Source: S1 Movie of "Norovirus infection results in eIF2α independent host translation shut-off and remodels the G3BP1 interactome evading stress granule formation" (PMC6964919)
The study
The authors infect mouse cells with murine norovirus (MNV) and ask how infection affects host protein synthesis, stress signalling and stress granules, which are membrane-less assemblies of stalled mRNAs and proteins.

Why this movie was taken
It follows two stress granule components in living cells, alongside work on fixed cells. BV2 mouse microglial cells stably express GFP-G3BP1 (cyan), an RNA-binding protein that can nucleate stress granules, and mCherry-eIF3E (magenta), a translation initiation factor subunit. Cells were infected with MNV at MOI 20 and imaged by spinning disk confocal with a 40x objective, every 15 min. There is no marker of infection, so individual cells cannot be scored as infected. The printed clock appears to be hours:minutes post infection, from 09:30 to 11:15 (the caption says 9h30 to 11 h). The first and last frames look like different fields, so the file may join several clips; this is unsure. Scale bar 10 µm.

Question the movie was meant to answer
How are G3BP1 and eIF3E distributed in living cells during this period of infection, and does either distribution change over time?

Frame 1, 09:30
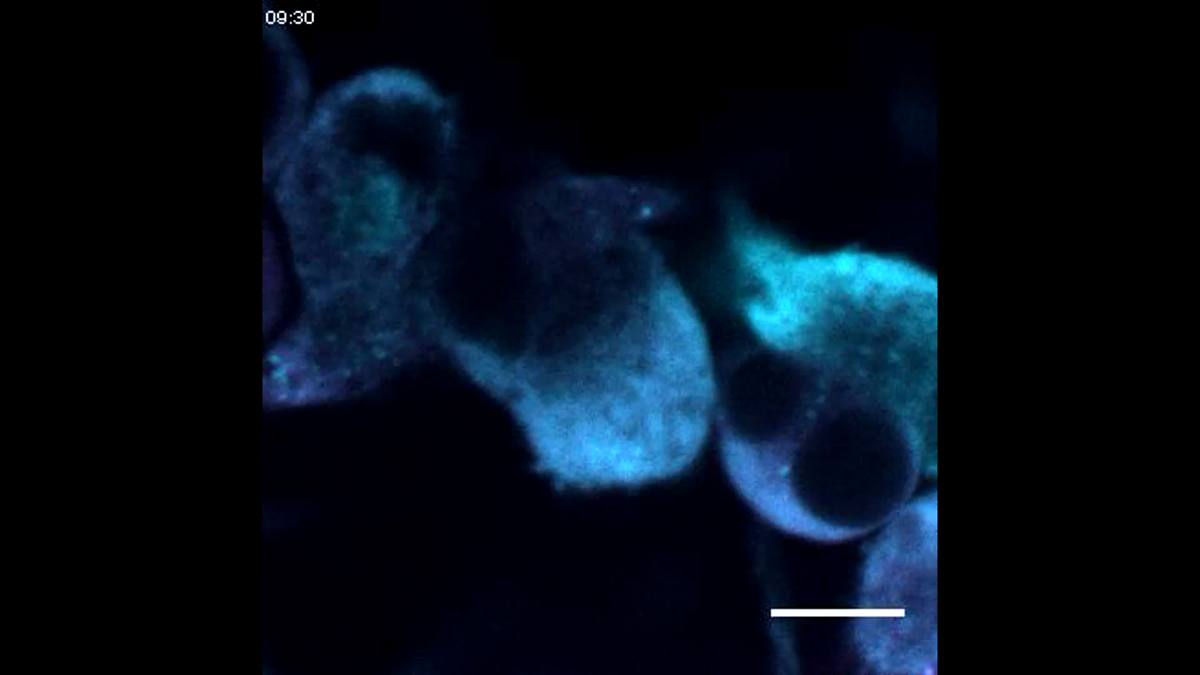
These microglial cells carry two reporters of the translation machinery. eIF3E belongs to eIF3, which helps load the small ribosomal subunit onto mRNA; G3BP1 binds RNA and normally stays dispersed through the cytoplasm. In other stressed cells, when initiation stalls, often through eIF2α phosphorylation, ribosomes run off and the exposed mRNA helps G3BP1 condense into granules that also hold eIF3. A virus needs host ribosomes but may trigger this response, so the experiment asks whether late MNV infection gathers the two proteins together, separates them or leaves them dispersed.

At 09:30 most of both proteins is still spread through the cytoplasm, but one cell already gathers G3BP1 into a loose patch, about 5 to 6 µm across, beside its probable nucleus. eIF3E there is no stronger, and apparently weaker, than in the rest of that cell, so the patch is not simply thicker cytoplasm; a local scaffold such as viral replication membranes is one guess. The central cell has no obvious large granules. Both reporters brighten together toward one of its poles, which thicker cytoplasm explains better than G3BP1 enrichment. A few small foci dot the cells, some holding both markers, but too sparse to call a full stress granule response. One cell's cytoplasm is squeezed into a crescent by two round, marker-free compartments, probably a nucleus and a vacuole or two vacuoles. The G3BP1 to eIF3E balance differs between cells, probably through unequal reporter expression, so each cell is best compared with itself.

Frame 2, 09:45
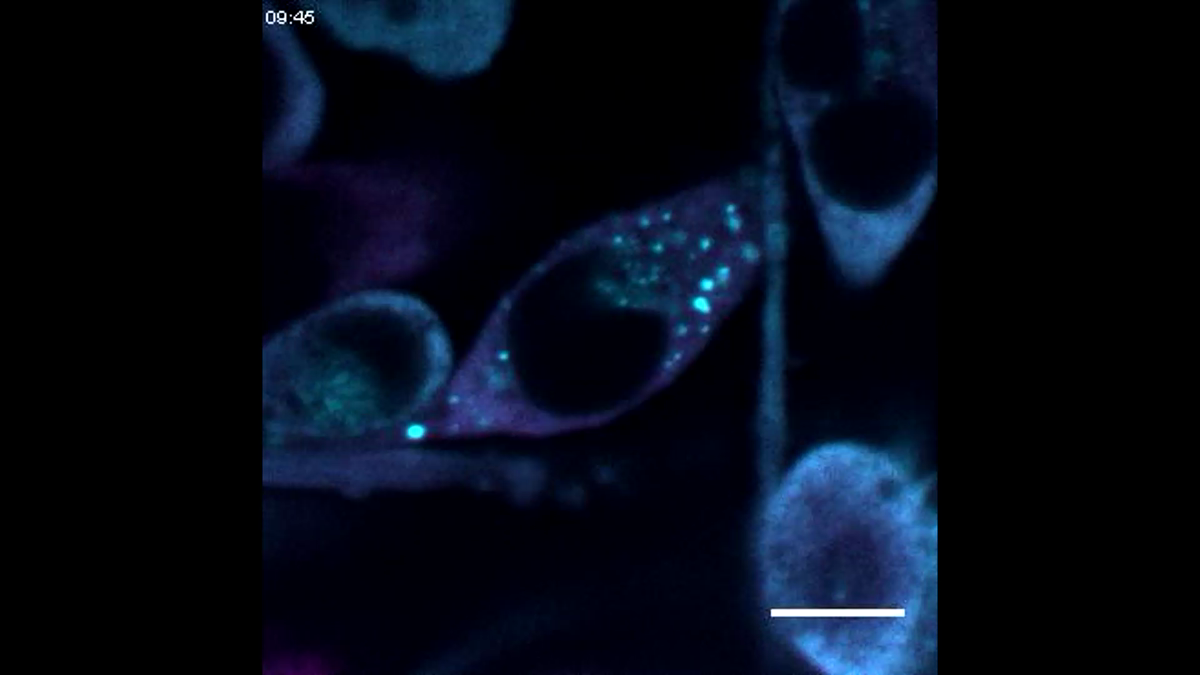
G3BP1 has condensed in one spindle-shaped cell, while eIF3E stays mostly dispersed. Two arrangements are visible: many compact G3BP1 foci, the largest about 1 µm across, and a finer, dimmer G3BP1 mesh about 6 µm across, tucked against a large marker-free compartment, probably the nucleus. The rest of the cytoplasm is eIF3E-rich and poor in G3BP1, as expected if these assemblies draw on the soluble G3BP1 pool. The mesh holds much less eIF3E than that cytoplasm. The strongest foci show no matching eIF3E enrichment; a few small, paler ones may hold both.

In other cells, granules formed by stalled initiation usually recruit eIF3, so these may be assemblies of a different composition. Infection could be drawing G3BP1 away, perhaps to viral replication sites, but reporter overexpression could also contribute.

Neighbouring cells keep G3BP1 largely diffuse, though one has a similar mesh-like G3BP1 zone near its nucleus without bright foci, so the response varies between cells. The granular cell cannot be matched with confidence to one at 09:30, so it does not show that granules formed within 15 minutes.

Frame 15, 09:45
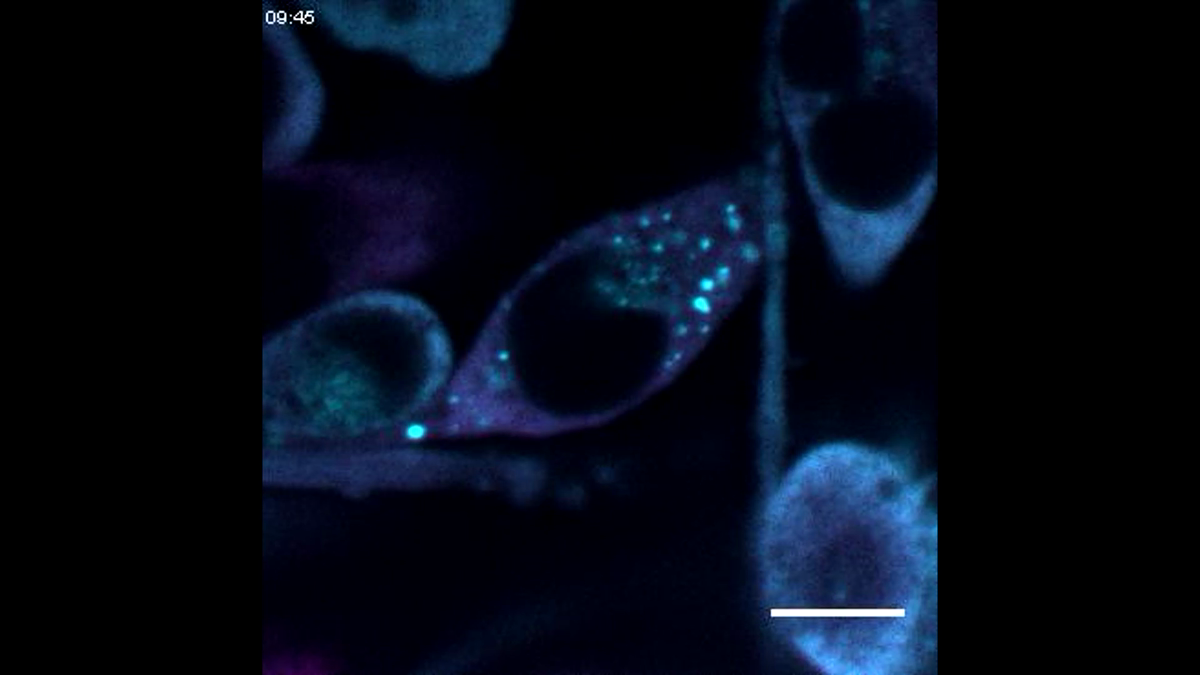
The system shows no new behaviour here: the clock stays at 09:45 and every G3BP1 focus keeps its place, size and brightness, so this is the same time point held on screen. Small granules in living cytoplasm normally jostle within seconds, and in other stressed cells they also fuse, so this stillness says nothing about whether these assemblies are solid, stable or growing.

The earlier reading therefore stands, with G3BP1 concentrated in foci and eIF3E mostly dispersed around them in the spindle-shaped cell. One of the brightest foci lies apart from the rest, at that cell's tapered tip where it meets its neighbour, so it could belong to either cell. The next real time point should be more telling: if the foci recruit eIF3E, they would look more like conventional stress granules, whereas continued exclusion would favour a different kind of G3BP1 assembly.

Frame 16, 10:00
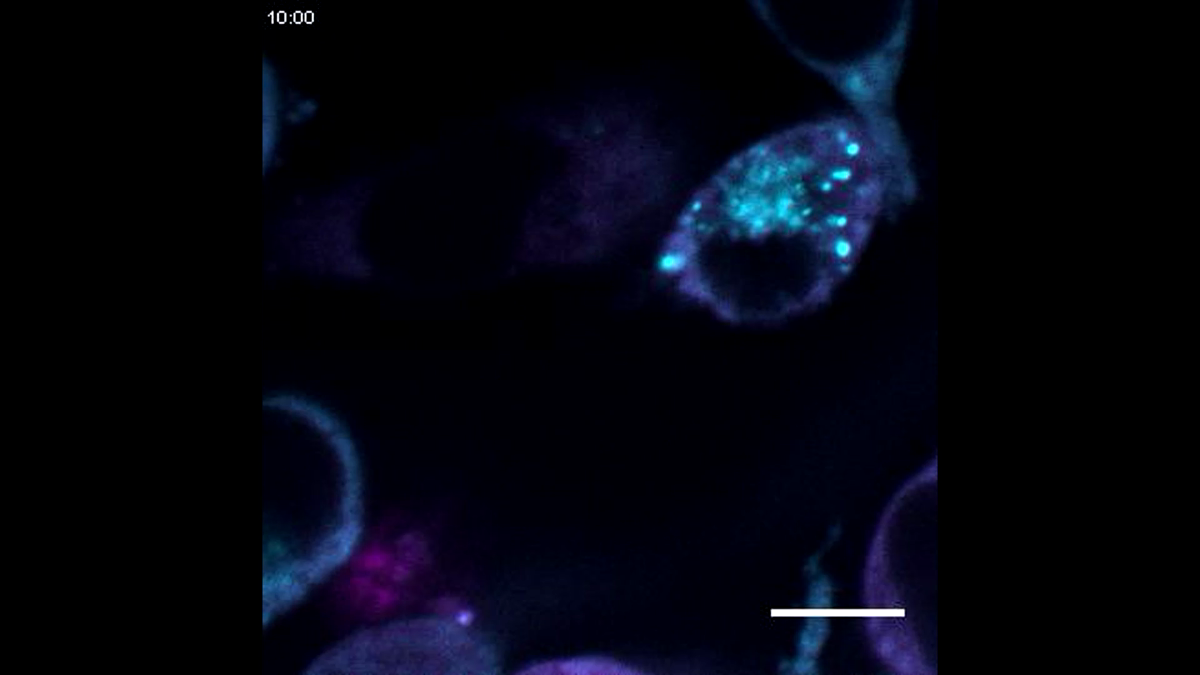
G3BP1 forms a dense granular mass about 7 µm across in one cell, nestled against the indented nucleus (the probable identity of the marker-free compartment), together with separate, compact foci nearer the cell edge. eIF3E is not gathered with it: within the mass its signal is less than half of that in the surrounding cytoplasm, and the brightest foci show no clear enrichment. This weakens the case for conventional stress granules.

In other work, MNV builds its replication complex beside the nucleus [PMC6356845], and infected macrophages move G3BP1 there while eIF3 keeps its normal distribution [PMC6581855]. The mass is therefore probably G3BP1 recruited to such a site, but no viral marker confirms this.

This may be the spindle-shaped cell of 09:45, now shorter: that cell had a fainter mesh in the same position and a bright focus at its tip, and a dim neighbour with relatively more eIF3E reporter lies on the same side at both times. Other neighbours do not match, so growth of the mesh into the mass over 15 minutes is possible but unproven.

Neighbours keep G3BP1 largely diffuse. A clumpy, eIF3E-reporter-rich patch lacking G3BP1 beside another cell could be debris or mCherry surviving in lysosomes.

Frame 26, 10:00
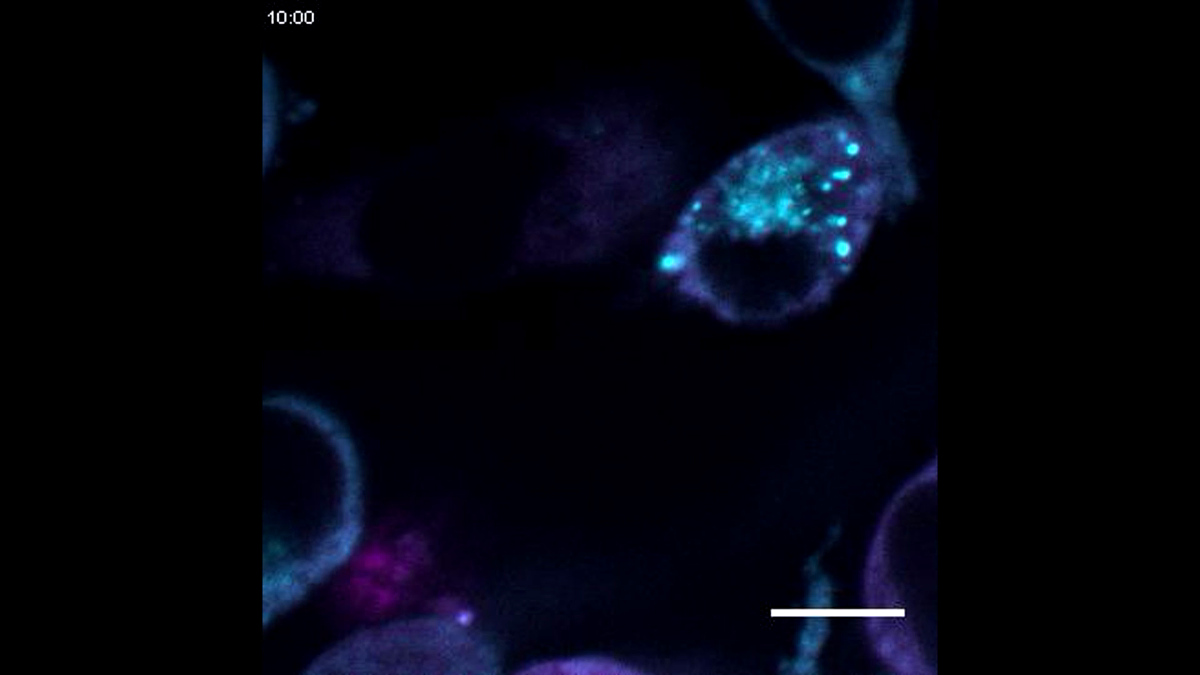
The cells show no new behaviour here: the clock still reads 10:00, and the perinuclear G3BP1 mass, the compact foci and the diffuse eIF3E are all unchanged, so this is the same time point held on screen. It says nothing about whether either G3BP1 assembly is stable, or whether the foci feed into the mass.

One detail bears on the missing eIF3E. A small focus at the edge of a neighbouring cell, beside the eIF3E-rich patch, carries both markers, so joint enrichment can be seen in this merge. That slightly favours real eIF3E exclusion from the G3BP1 assemblies, but only slightly: that cell may express more mCherry-eIF3E, and the focus could itself be debris. If the same cell can be followed at the next time point, a mass that grows as the foci shrink would suggest that the two share one G3BP1 pool.

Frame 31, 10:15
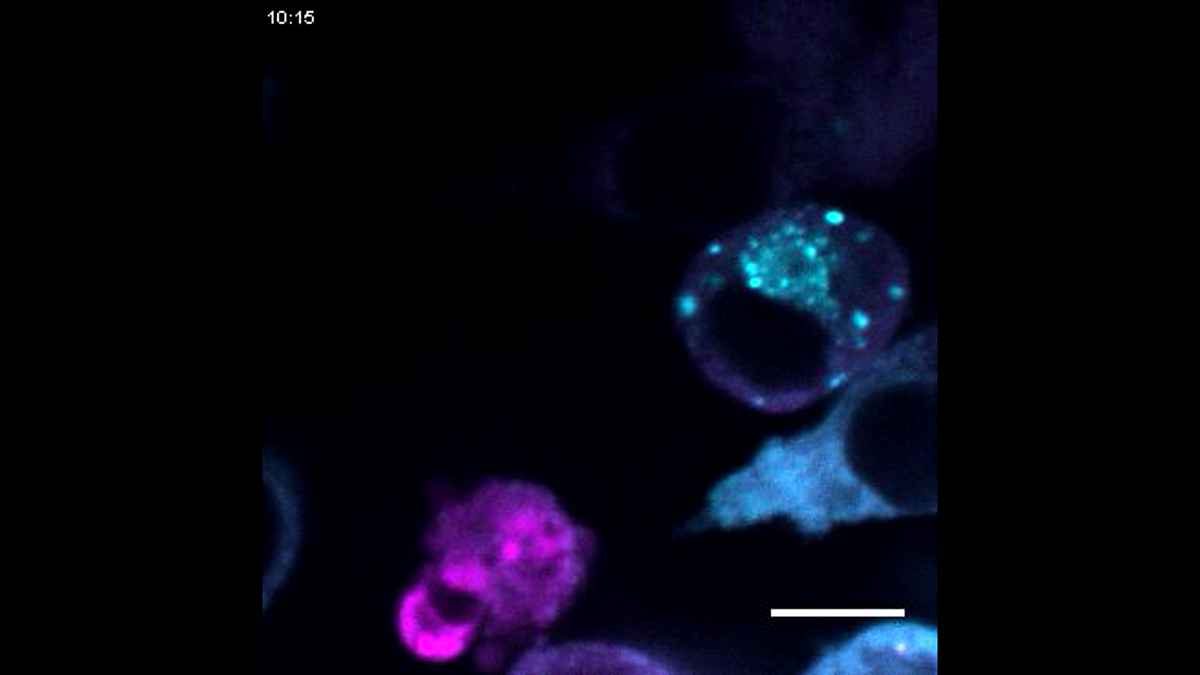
The G3BP1 assemblies appear to persist in what is probably the same cell, since the indented nucleus, perinuclear mass and a focus at the same flank all recur. The cell is now rounder. Its mass is still about 7 µm across but more sharply bounded, with distinct puncta set in a finer mesh. Compact foci remain around the periphery, so there is no clear sign of the mass growing at their expense. Structure lasting 15 minutes suits G3BP1 held at a scaffold such as replication membranes, though that remains a guess.

eIF3E still shows no enrichment in the mass or brightest foci; two paler foci along the far rim may contain some. Both reporters look dimmer in the cytoplasm, which could reflect rounding or a different focal plane.

Nearby, a lobed, eIF3E-reporter-rich body lacking G3BP1 looks like a dying cell or its remains, perhaps the earlier patch brought into view. Its mCherry signal should not be read as stress granules. Other neighbours keep both proteins largely diffuse.

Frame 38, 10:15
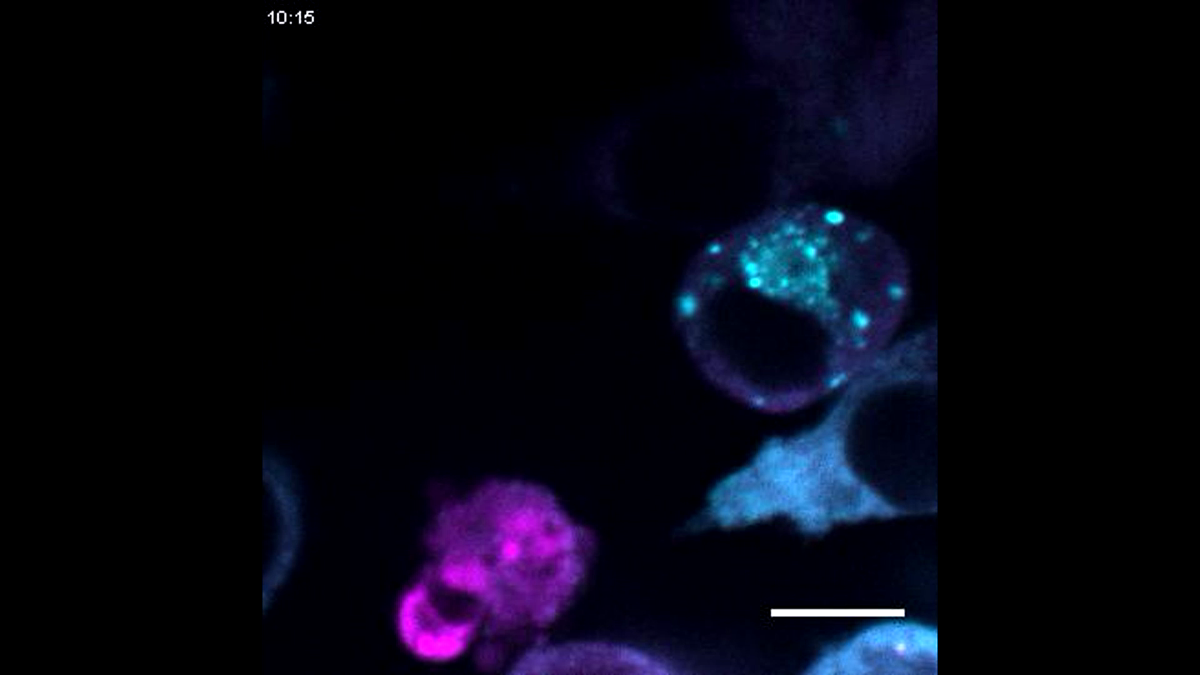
The cells show no new behaviour here: the clock still reads 10:15, and the perinuclear G3BP1 mass, its puncta and the peripheral foci are unchanged, so this is the same time point held on screen.

The held view does allow a comparison. The cell touching the rounded one keeps both reporters bright and diffuse, so whatever gathers G3BP1 acts within individual cells rather than evenly across neighbours. At MOI 20 most cells should receive virus, so the neighbour may be at an earlier stage, or infected cells may not all respond alike.

In the rounded cell, G3BP1 loss from the cytoplasm fits its capture in the mass and foci. The low eIF3E signal has no such explanation, because no assembly visibly concentrates it. Lower expression, the focal plane or reduced protein synthesis could each account for it, though stable mCherry would fade only slowly after a shutoff. Weak eIF3E signal also makes its exclusion from the assemblies harder to prove in this cell.

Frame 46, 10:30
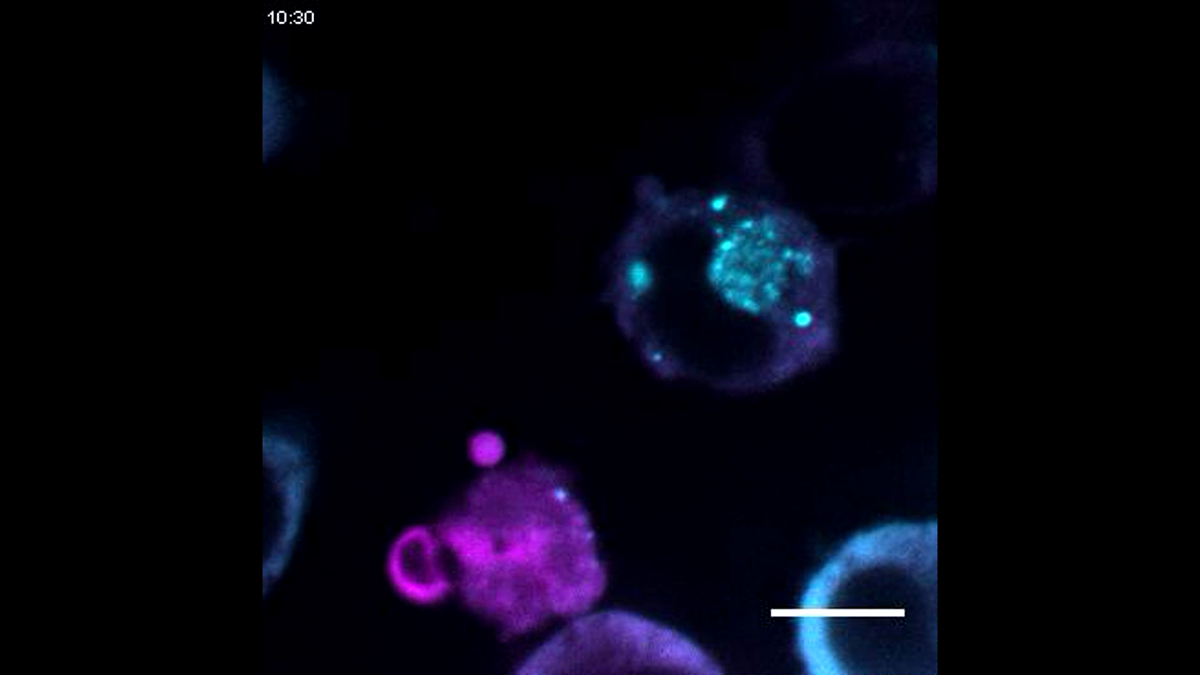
The G3BP1 mass persists beside the nucleus in what is probably the same cell, now a compact, roughly round cluster still 6 to 7 µm across, with the nucleus curving around it. About half of the distinct peripheral G3BP1 foci are gone from view, yet the mass has not clearly grown. They may have fused, dissolved, joined the mass or left the focal plane, so a shared G3BP1 pool remains untested. The brightest remaining focus is round, as expected of a condensate, and still shows no visible eIF3E enrichment; eIF3E stays faint and diffuse.

A small bleb now projects from this cell, perhaps early damage. The eIF3E-reporter-rich body now has a separate sphere and a ring-like lobe, supporting a dying cell; MNV triggers apoptosis in other work. Its edge carries a focus holding both markers, so it does not lack G3BP1 entirely, and the similar focus at 10:00 may have been its own.

The diffuse cell that touched the granular one is no longer there, probably having retracted or moved.

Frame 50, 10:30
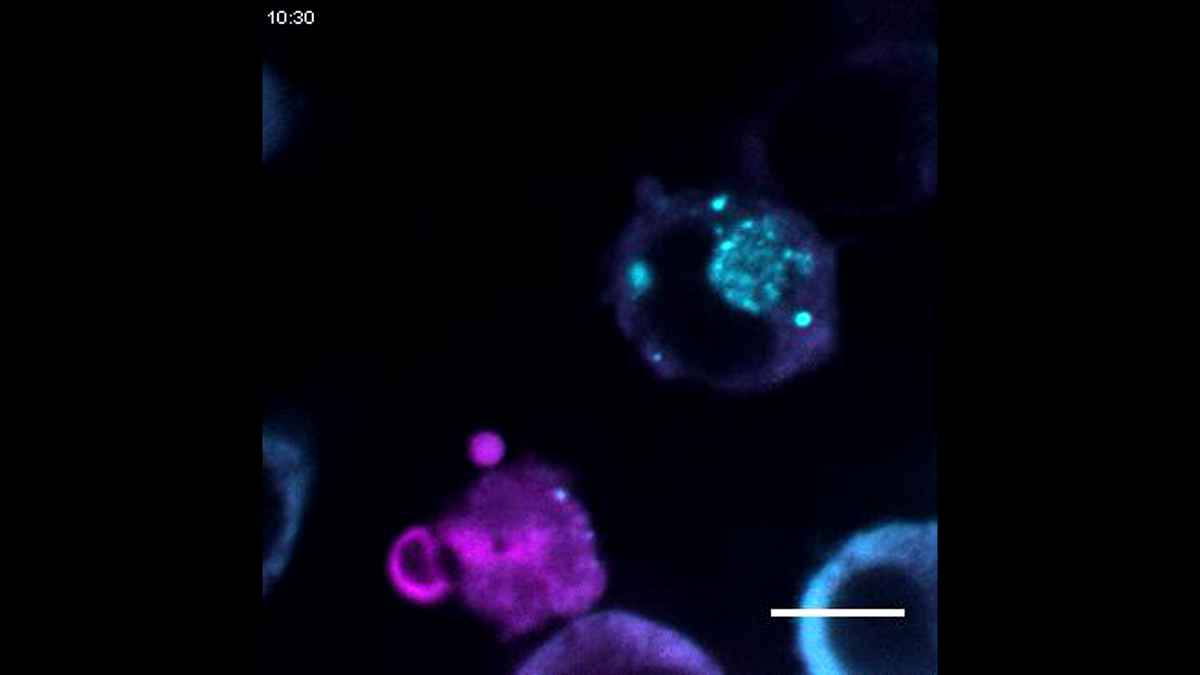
The cells show no new behaviour here: the clock still reads 10:30, and the G3BP1 mass, the remaining foci, the bleb and the dying cell are all unchanged, so this is the same time point held on screen. It cannot show whether the foci are exchanging material with the mass or whether the bleb is growing.

The held view does offer a limited comparison for the weak eIF3E signal. A neighbour beside the granular cell is even dimmer in both reporters and has no obvious large G3BP1 assembly in view. Only its probable nucleus and a thin rim of cytoplasm are in this plane, however, and a similar dim cell there at 10:15 held one faint G3BP1 focus, so it cannot serve as a cell without granules. It does show that reporter brightness varies between cells, through expression, focal depth or both, so the granular cell's faint eIF3E is not by itself evidence of an infection effect. Within the granular cell, G3BP1 is dim in the cytoplasm but intense in the assemblies, which remains a real redistribution.

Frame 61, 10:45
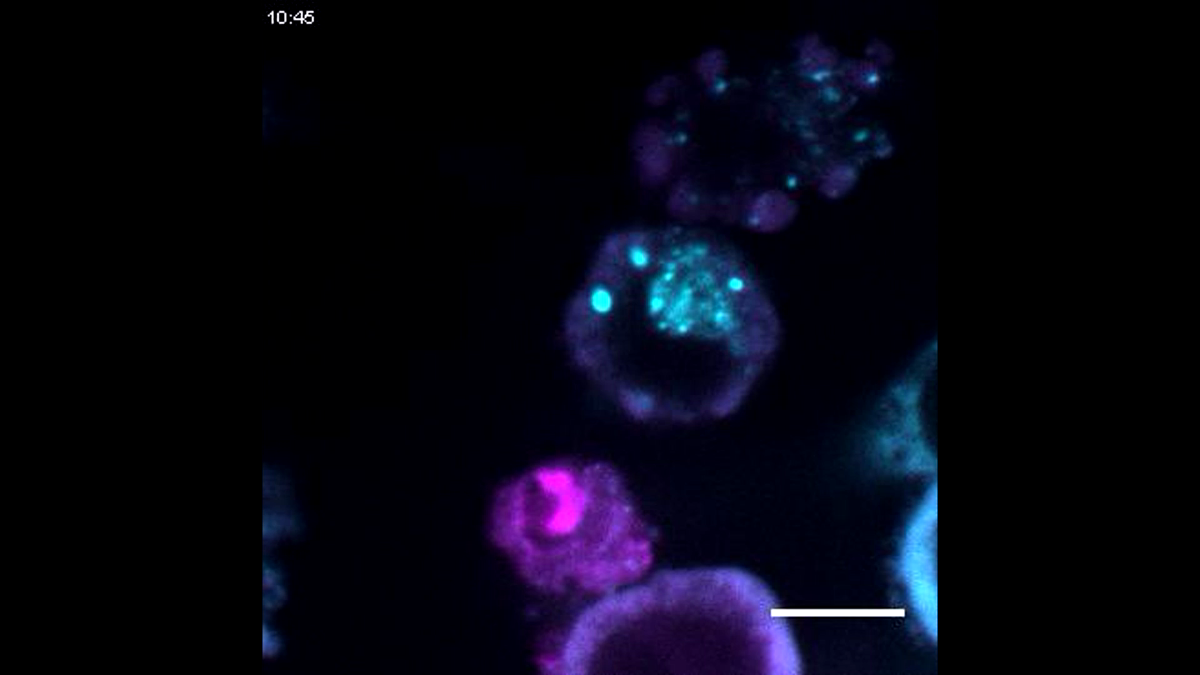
A cell beside the granular one has broken out in blebs, most likely entering apoptosis, and G3BP1 is scattered through it as small foci and a loose mesh. eIF3E fills the blebs diffusely, while the G3BP1 foci lie mainly in the cell body or at bleb bases, so the two proteins stay separate even here. In other work, caspase-cleaved ROCK1 drives such blebbing [PMC8087448]. This is probably the dim neighbour of 10:30, judging by position; its foci may have formed since then or come into the plane. Infection would be one explanation, dying itself another.

The granular cell keeps its perinuclear mass, essentially unchanged at about 7 by 6 µm and still without visible eIF3E enrichment. Its flank focus, if the same one, is now brighter and rounder, through growth or better focus. Its small bleb is gone from view, through retraction or a change of plane, so whether it was early damage stays open.

The dying eIF3E-rich cell is more compact, with reporter packed into a crescent poor in G3BP1, probably a collapsed or degradative compartment.

